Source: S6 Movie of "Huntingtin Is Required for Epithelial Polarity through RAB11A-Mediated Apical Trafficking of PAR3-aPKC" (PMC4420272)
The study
The authors reduce HTT in mouse mammary gland and in cultured epithelial cells, and examine apical-basolateral polarity, vesicle trafficking and lumen formation. MDCK (dog kidney) cells are grown in Matrigel, where they form 3-D cysts (also called acini).

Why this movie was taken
It is one of a set following membrane trafficking live in 4-day cysts. Here the cells stably express shHTT2, a short hairpin RNA against dog HTT, and were transfected with the polarity protein PAR3 tagged with GFP. The matching control cysts with PAR3-GFP are in another movie. Cysts were given FM4-64 (4 µM), a lipophilic dye that labels membranes and endocytic vesicles, for 30 min before imaging. Single greyscale panel, presumably FM4-64; the channel is not labelled. Spinning-disk confocal, maximum intensity projections of 50 planes (0.6 µm apart in the caption, 1 µm in the methods). Stacks were taken every 5 min for 2 h, but the file has only 4 frames, so the interval shown is unsure. No clock or scale bar.

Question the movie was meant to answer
Where is FM4-64 found over time in HTT-knockdown cysts expressing PAR3-GFP?

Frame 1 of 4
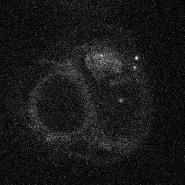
MDCK cells in Matrigel normally build a hollow cyst one cell thick, with basal membranes facing the matrix, apical membranes lining a single central lumen, and tight junctions between the two. From other work, PAR3 helps mark the apical initiation site, and RAB11 endosomes carry apical cargo there to open the lumen (PMC4976216). HTT scaffolds vesicles to molecular motors, as shown best in neurons (PMC10365837), so its loss could disturb both the delivery of PAR3 and the traffic that depends on it. FM4-64 inserts into exposed membrane and enters cells by endocytosis, so its position after loading reports where membrane has gone. In this study's control cysts the dye comes to rim one central lumen over the four frames, only weakly at first. This movie asks whether it does so when HTT is depleted but PAR3-GFP is supplied.

At the start, this cyst has no rim of labelled membrane around a single central space. Weak, diffuse signal, presumably FM4-64, surrounds two rounded dark spaces separated by a shared band; the better defined one lies off-centre and spans about a third of the cyst's width. These may be two lumens, which would fit disturbed lumen formation, but unlabelled cell interiors or nuclei are possible without a junction or nuclear marker. A compact patch, well inside the faint outer contour, holds the most dye and may be an endosomal pool in one cell. A few bright puncta, probably endosomes or dye aggregates, lie near the edge and within the second dark space. The signal is too noisy to assign to apical or basal membrane, and weak apical label this early would not by itself show a defect.

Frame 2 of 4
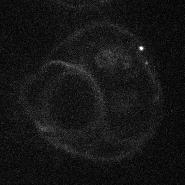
FM4-64, if that is the label, now traces two kinds of surface: a thin outer contour, probably the basal membrane facing the matrix, and a brighter curved band beside the off-centre dark space. That space keeps its own dimmer, hazy rim just inside the band, so the band could be a border between cells and the space either an eccentric lumen or an unlabelled nucleus in dye-containing cytoplasm. The second dark space has lost its clear border and now holds a faint hazy pool, so my earlier two-lumen reading is weaker.

The dye still does not rim a single central lumen. The dye-rich patch is fainter, and the punctum inside the cyst is gone; endosomes may have moved, fused, lost dye or left the imaged depth, but bleaching or display scaling could dim them too. The two edge puncta, if the same ones, have separated from about 6% to 11% of the cyst's width. Once the drift of the whole cyst is allowed for, the brighter one has moved mainly along the surface, which suits objects attached to the cyst edge as well as vesicle transport. The cyst outline is no wider than before (within about 3%), so the sharper contour is a clearer view of the same surface and not growth.

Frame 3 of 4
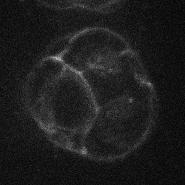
FM4-64, if that is the label, now marks probable cell-cell contacts as well as the outer basal surface. The curved band meets the cyst's outer contour at a bright, indented, Y-shaped corner and runs toward another bright spot on the opposite edge, as a border between bulging cells would. Short segments also reach inward from the far side. Dye from the matrix can reach lateral membrane up to the tight junctions, and in this study's control cysts lateral borders are already bright before the apical rim is, so this pattern needs no apical delivery.

Reading the band as a border favours placing the off-centre dark oval inside one cell. Its rim is still hazier than the border, so it may be an unlabelled nucleus surrounded by dye-containing cytoplasm, though a lumen or large vacuole cannot be excluded. Two hazy patches persist in the cells across the border, possibly internalised endosomal pools. The edge puncta are no longer recognisable. One small punctum lies inside the cyst close to where the internal one was in frame 1, so the same compartment may have come back into view.

No rim encloses a single central lumen. The sharper borders could reflect dye spreading, but a depth shift is equally plausible, so I would not infer new contacts.

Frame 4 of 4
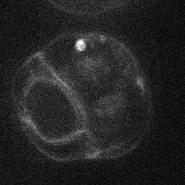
FM4-64, if that is the label, now outlines the large off-centre space with a nearly complete rim. On the side facing the matrix much of the rim is a distinct arc, separated from the basal surface by a thin, dim layer, probably cytoplasm. Toward the cyst centre it runs against the long cell-cell border, which looks thick and partly doubled. The rim is about 1.6 times as bright as the outer basal contour and nearly as bright as the border. That suits true membrane, so my nucleus reading in frame 3 is weaker; an eccentric lumen or large vacuole is again plausible, though an apical marker would be needed to decide. The space has not grown beyond its first-frame size, about a third of the cyst's width.

The border has straightened and its corner is less indented, perhaps from cell rounding or reduced tension, or from a different depth.

A compact, intensely labelled body has appeared just inside the basal surface. With no visible precursor at that place, it could be a large endosomal compartment, a cell fragment or a dye aggregate that came into the imaged depth. Similar bright bodies occur in this study's HTT-depleted cyst without PAR3-GFP, so it need not be an effect of PAR3.

Hazy internal pools persist, and no rim encloses a central lumen. In the matching control the central lumen's rim reaches about three times the basal signal by its last frame, so this cyst shows no clear return to that pattern, although dye does gather around the misplaced space.

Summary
MDCK cysts normally send apical membrane to one central lumen, using PAR3 as a positional cue and HTT to link vesicles to microtubule motors. Here HTT is depleted and PAR3-GFP supplied, and the dye, presumably FM4-64, reports membrane exposed to the medium plus what cells have endocytosed. The interval is unsure, so times are frame numbers.

In frame 1 signal was diffuse around dark spaces, with a bright internal patch and a few puncta. By frame 2 a basal contour, already faint in frame 1, and a band beside the off-centre space were clear. In frame 3 probable cell-cell borders stood out, meeting the basal surface at a Y-shaped corner. In frame 4 the off-centre space had a sharp, nearly complete rim, the long border was straighter, and a compact bright body lay just inside the basal surface.

The cyst's width stayed nearly constant and the off-centre space stayed near a third of it, so neither visibly expanded. Hazy internal pools were present in frames 2–4. Because the frames look more like thin sections than deep projections, changing depth could explain much of the apparent remodelling.

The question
The movie answers this partly. Signal, if FM4-64, lies at the outer basal surface (faint in frame 1, clear in frames 2–4), along probable lateral borders (clearest in frames 3 and 4), around an off-centre space (diffuse in frames 1–3, sharpest in frame 4), and in internal pools and puncta. It does not rim one central lumen in any frame.

In the matching PAR3-GFP control cyst, the dye rims a single central lumen and the rim rises from about 1.2–1.4 times the basal signal in the first two frames to about 3 times in the last. In HTT-depleted cysts given full-length HTT or RAB11A-Q70L, a single lumen is likewise rimmed brightly. Here the rim of the off-centre space ends at about 1.6 times basal. If that space is a lumen, some dye did reach apical membrane, but at an eccentric site and less strongly. The HTT-depleted cyst without PAR3-GFP also has several bright-rimmed spaces by its later frames. Thus this cyst shows no clear rescue by PAR3-GFP, yet cannot exclude a partial one. One cyst per condition, an unlabelled channel and no apical marker prevent a firm attribution to HTT loss.

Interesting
1. The off-centre space has a rim distinct from the basal surface in frame 4. It could be a misplaced lumen or an intracellular apical vacuole, with a nucleus less likely; confidence is moderate that the rim is membrane, low on its identity. Podocalyxin, ZO-1 and DNA staining, plus a membrane-impermeant fluid dye, would separate these.

2. Two hazy pools sit on the other side of the long border, clearest in frames 3 and 4. They could be recycling endosomes stalled short of the apical surface, but nuclei or PAR3-GFP signal are possible; confidence is low. RAB11 and nuclear markers, pulse-chase of dye, and HTT re-expression would test this.

3. The compact body in frame 4 is much larger than earlier puncta, about 6% of the cyst's width. It might be clustered endosomes, an apoptotic fragment or a dye aggregate; it is clearly present, but its origin is unknown, and similar bodies occur in the HTT-depleted cyst without PAR3-GFP. Full z-stacks at 5 min, LAMP1 and cleaved caspase-3 staining, and dye-only Matrigel would help.

